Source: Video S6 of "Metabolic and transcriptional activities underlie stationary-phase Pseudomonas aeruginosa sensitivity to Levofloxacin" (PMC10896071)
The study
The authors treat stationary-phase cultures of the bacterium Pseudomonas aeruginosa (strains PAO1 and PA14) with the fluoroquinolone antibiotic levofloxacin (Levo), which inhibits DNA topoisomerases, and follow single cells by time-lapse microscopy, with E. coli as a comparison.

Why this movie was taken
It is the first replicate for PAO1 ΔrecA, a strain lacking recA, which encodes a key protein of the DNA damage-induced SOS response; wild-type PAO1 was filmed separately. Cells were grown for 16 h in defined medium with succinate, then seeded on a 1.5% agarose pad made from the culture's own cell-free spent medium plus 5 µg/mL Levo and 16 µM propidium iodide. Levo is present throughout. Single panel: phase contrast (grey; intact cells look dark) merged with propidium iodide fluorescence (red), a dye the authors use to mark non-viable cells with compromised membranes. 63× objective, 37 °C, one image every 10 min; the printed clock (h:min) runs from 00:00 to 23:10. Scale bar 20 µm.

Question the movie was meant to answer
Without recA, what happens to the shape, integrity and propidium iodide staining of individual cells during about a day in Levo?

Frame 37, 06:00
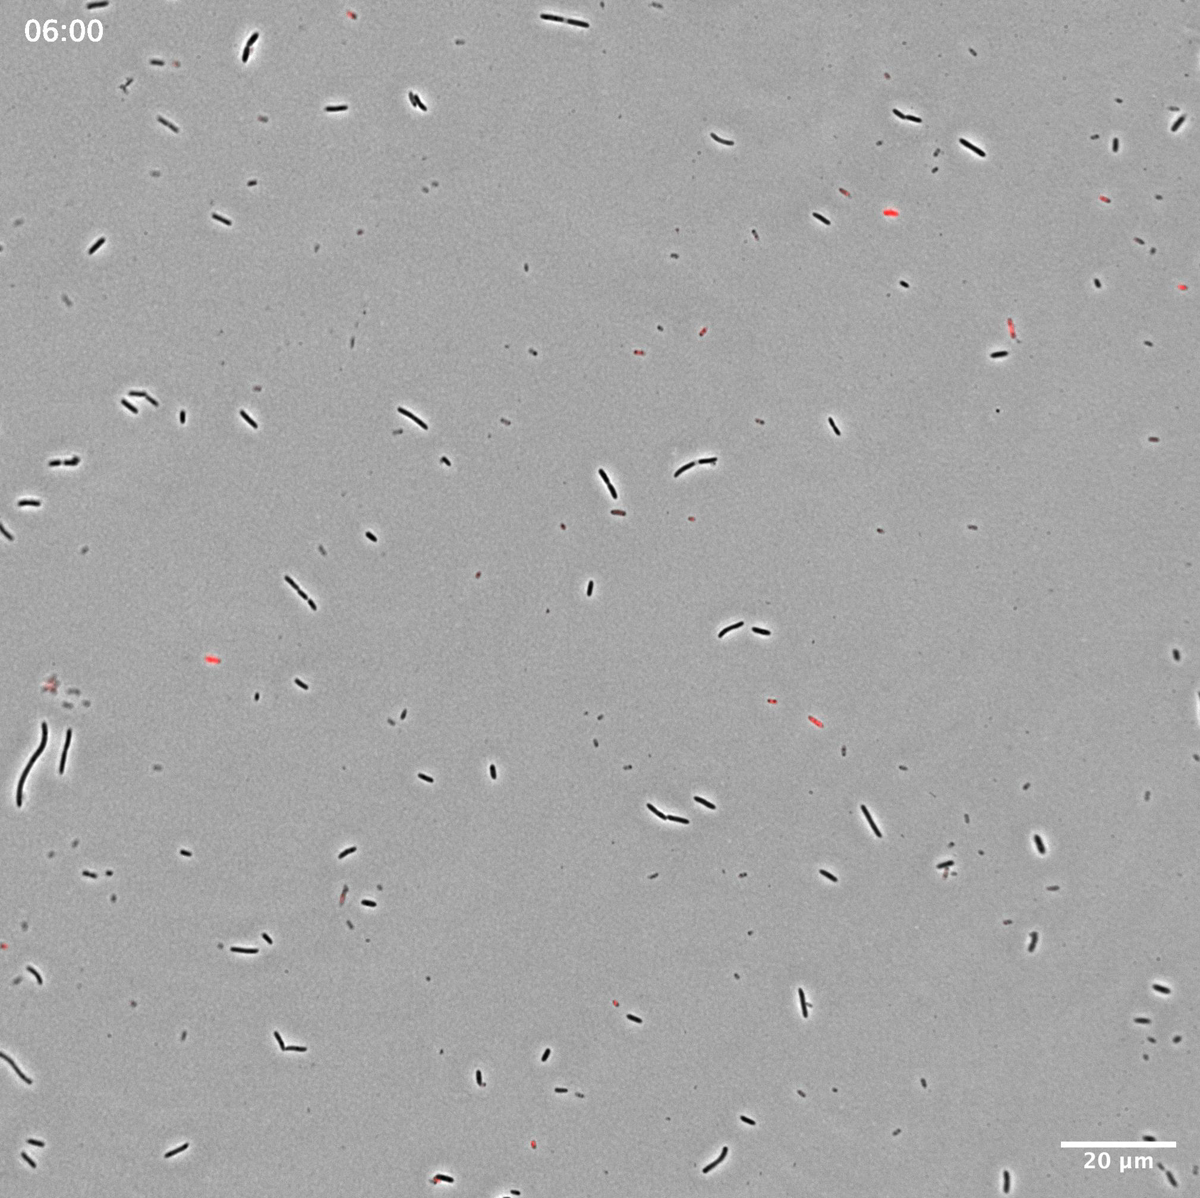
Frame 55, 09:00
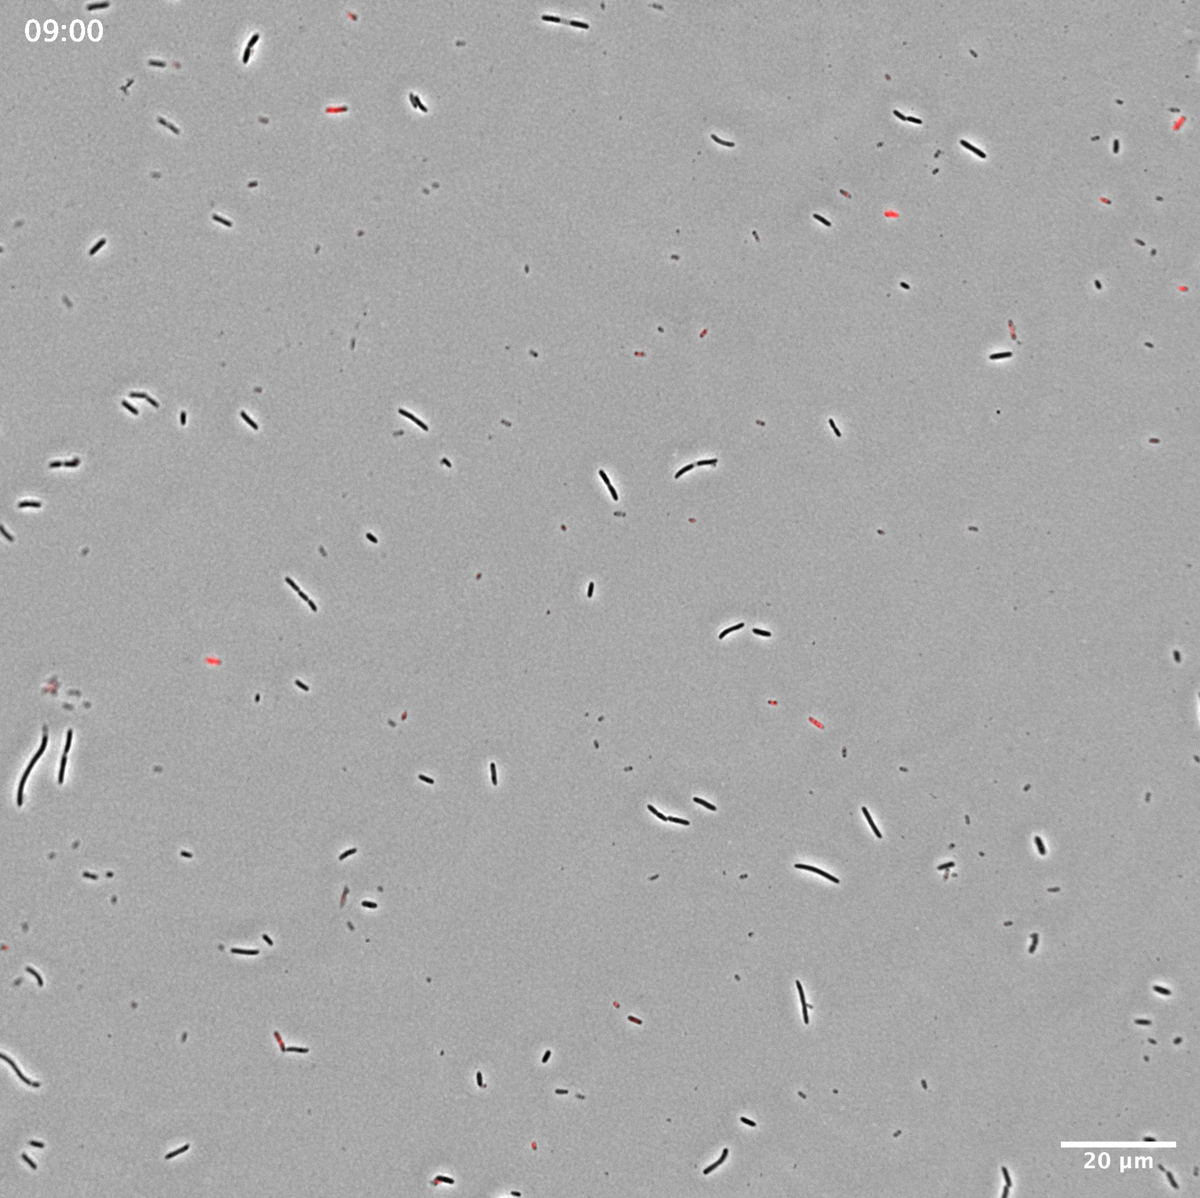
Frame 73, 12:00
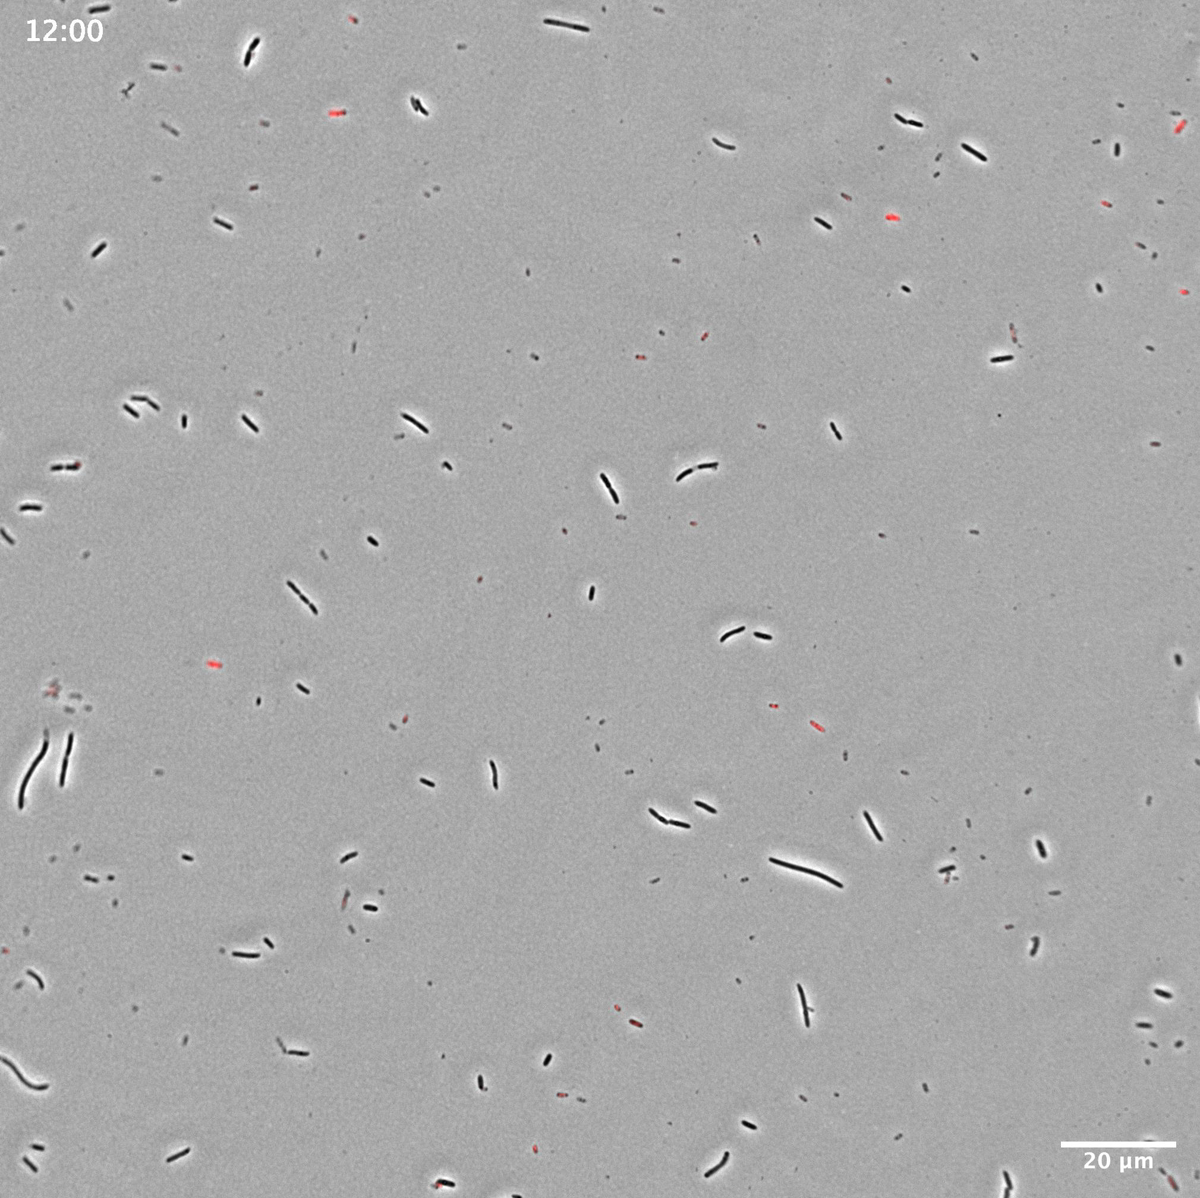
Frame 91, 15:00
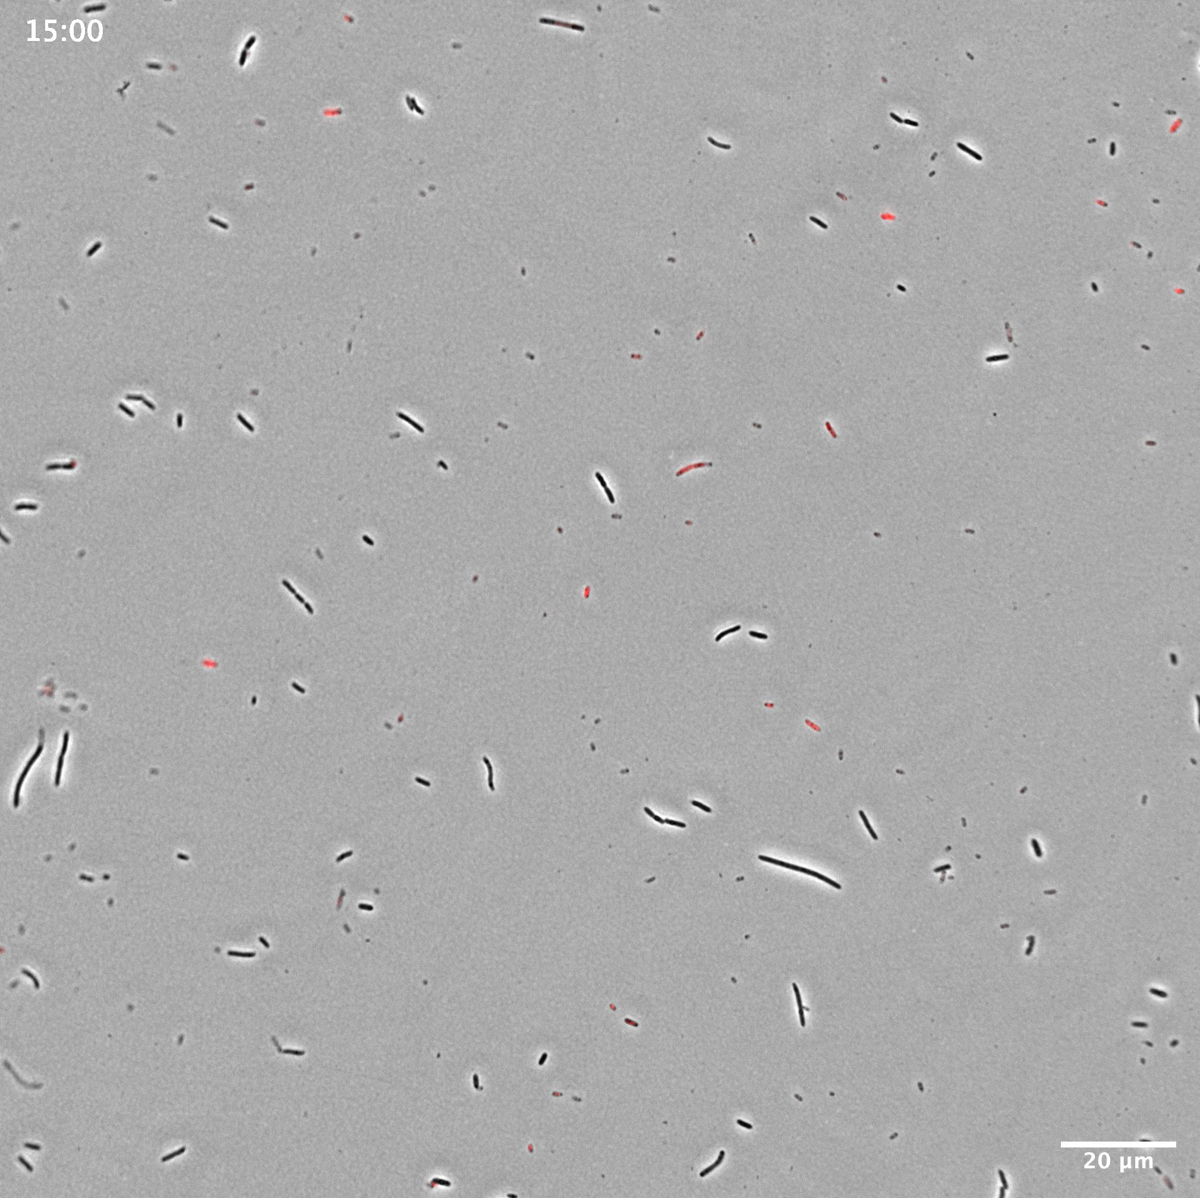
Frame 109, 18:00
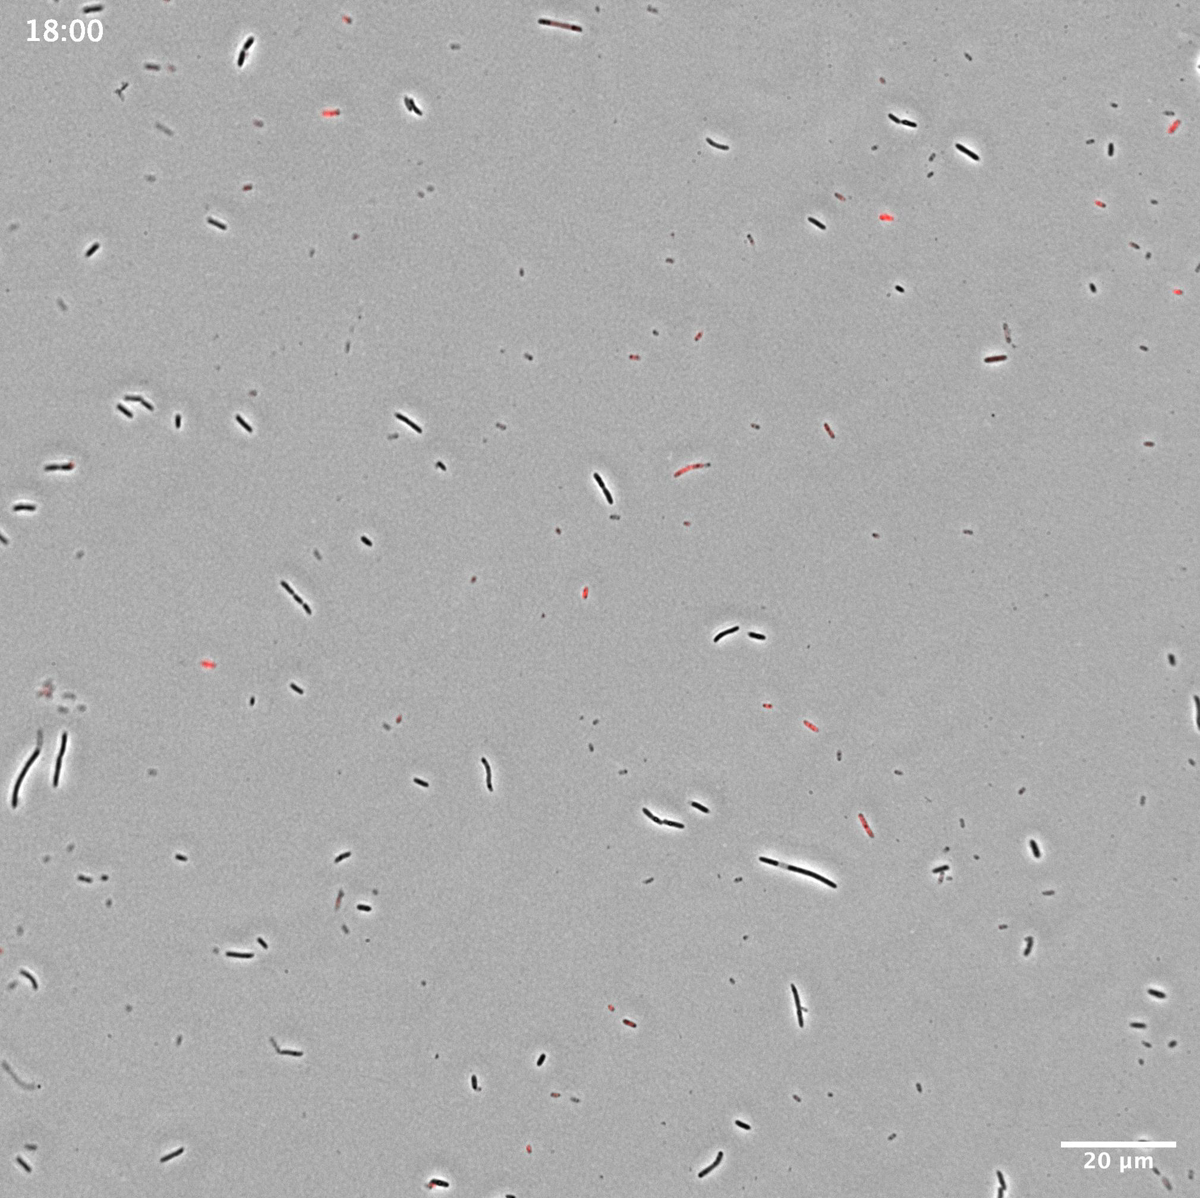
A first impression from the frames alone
Retracted cytoplasm stays withdrawn for hours, then refills the pale space in one step, and the cell fails one to two and a half hours later. Seen: a pale gap or pole forms, persists, then fills within a ten-minute step (about 11:00, 13:00, 14:30 and 19:40) while the dense part lightens. Each cell then stains or collapses; the filament's pole stays pale for about 13 h before refilling. Established: a plasmolysed protoplast stays withdrawn only while its inner membrane holds solutes. Inference: refilling marks the first small-solute leak, before the membrane admits propidium iodide. It would be an early, label-free sign of coming death in a class of cells where phase contrast alone could look like recovery. The late starter supports this only weakly: its gap never closed and it never stained.

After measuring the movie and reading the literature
Shrunken dying bacteria abruptly refill, then stain dead
In one movie of levofloxacin-treated bacteria, nine cells whose contents had shrunk away from their ends or middle refilled within one or a few ten-minute frames while turning paler, and all nine took up the dead-cell dye 30 to 150 minutes later; whether a leaking membrane causes the refill was not tested.

What cannot be settled here comes first: no membrane, potential or periplasmic marker exists, and weak PI is clipped to zero, so neither the cause of the refill nor true PI exclusion before it could be tested.

Levofloxacin-treated Pseudomonas cells lengthen, and in some the dense cell body then draws back, leaving a pale pole or gap. The first reader saw such spaces suddenly refill, with the cell failing soon after. Kymographs along drift-corrected cells confirm this for three of the four named cells. The filament keeps a pale pole for nearly 13 h; between frames 118 and 119 its dark length jumps from 10.5 to 14.0 um and its core lightens, while integrated contrast barely changes. Collapse follows ten frames later. The edge rod could not be confirmed by measurement. Seven further cells behave similarly at unrelated times, one of them weakly.

A detector, tuned after seeing this movie and so not blind, flagged nine distinct interior cells after frame 40; all nine became PI-positive 30-150 min later. Its one other hit is an edge artefact. About half of the dying cells show no refill, and two plainly stain directly, so this is one route among several.

The best reading is deplasmolysis as the inner membrane begins to fail: water enters and the dense body dilutes to fill its old envelope. That is inference. Against the strict order 'refill, then PI admitted', PI in PA14 ΔrecA climbs from the refill frame itself in three cells and within three frames in three more; another had PI before its supposed step. Gap closure alone does not foretell death: two wild-type gaps closed without obvious paling and those cells stayed dark for four hours or to the end. In two pairs only one half refilled, so some gaps separate closed compartments.

By kymograph the behaviour recurs in at least 6 of 23 objects in PA14 ΔrecA, 1 of 41 in the second PAO1 ΔrecA replicate and 4 of 83 in wild type, but the detector gives no significant support in those movies. Four movies were not opened.

The source paper's text, Figs 2 and 3 and searched captions do not mention it; supplementary figure images were not seen. The nearest paper, PMC8055701, showed plasmolysis-like condensation and later lysis in ciprofloxacin-treated E. coli, with dye entering at condensation and re-expansion only after hypo-osmotic shock. What remains new is a spontaneous refill between withdrawal and visible staining. The decisive test is unclipped PI plus a membrane-potential dye at one-minute intervals.

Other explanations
1. Live turgor recovery followed by independent death (15%). For: two wild-type gaps closed without obvious paling: (637,592), gap 33-38, dark until lysis at 62; (603,196), gap about 94-109, dark to the end at 145. Against: the 9 S6 refills pale and all stain. Gap closure alone does not predict death.
2. Septum or space between daughters (5% as whole explanation; part of some cells likely). For: in the curved pair and (906,108) only one half pales. Against: pale poles refill with no daughter there; the top rod's halves fill in the same frame.
3. Outer-envelope failure releasing periplasmic osmolytes while the inner membrane holds (14%). Fits a PI lag, fits less well the PI rise at refill in S8; no marker excludes it.
4. Artefact of focus, drift, splicing or merge scaling (1% for the refill). Clipping is a real problem for PI timing.
5. Small gaps that narrow slowly, (64,746), or persist, (65,454): different behaviour, not counted.

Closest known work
PMC8055701 (opened by passages): nearest. Ciprofloxacin-treated E. coli show phase-light regions proven by membrane markers to be plasmolysis; about 90% of condensed cells later 'lyse' (cytoplasm entirely phase-light) minutes to hours later. SAME: fluoroquinolone, retracted protoplast, delayed failure. DIFFERENT: SYTOX Blue rises AT condensation; re-expansion was seen only transiently in about 10% after imposed hypo-osmotic shock. LEFT AS NEW: a spontaneous refill-with-paling between withdrawal and visible PI, in P. aeruginosa. Their 'lysis' could include such a step; its movies were not seen.
PMC5509375 (LL-37 on E. coli, opened by passages): permeabilisation goes with shrinkage, the opposite sign.
PMC10113371, PMC4834629, PMC8386018: search listing only, not opened.
Deplasmolysis when a membrane admits the osmolyte is established physiology.

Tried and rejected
A fixed crop without drift correction showed the wrong cell. Whole-run detection was swamped by growth-phase hits (28 v 7 reversed in S6), so it was limited to later frames and to before death; this tuning was post hoc. Detector not usable in S7 or S1; in S8 nearly all cells die. Detector hits that did not die: 1 in S6 (edge), 3 in S7, 4 in S1; those in S7 and S1 were not individually resolved. Two rows of a check (S6 cells 44 and 36) show neither step nor PI, unlike the same-numbered cells; cell numbering can shift with the slightly different threshold, so they are taken as uninformative, not checked. Rejected: 'any gap closure predicts death' (two wild-type closures); 'depends on recA loss' (seen in wild type); 'all deaths pass through refill' (two direct stainings). Call budget was spent before the remaining replicates and E. coli could be opened.

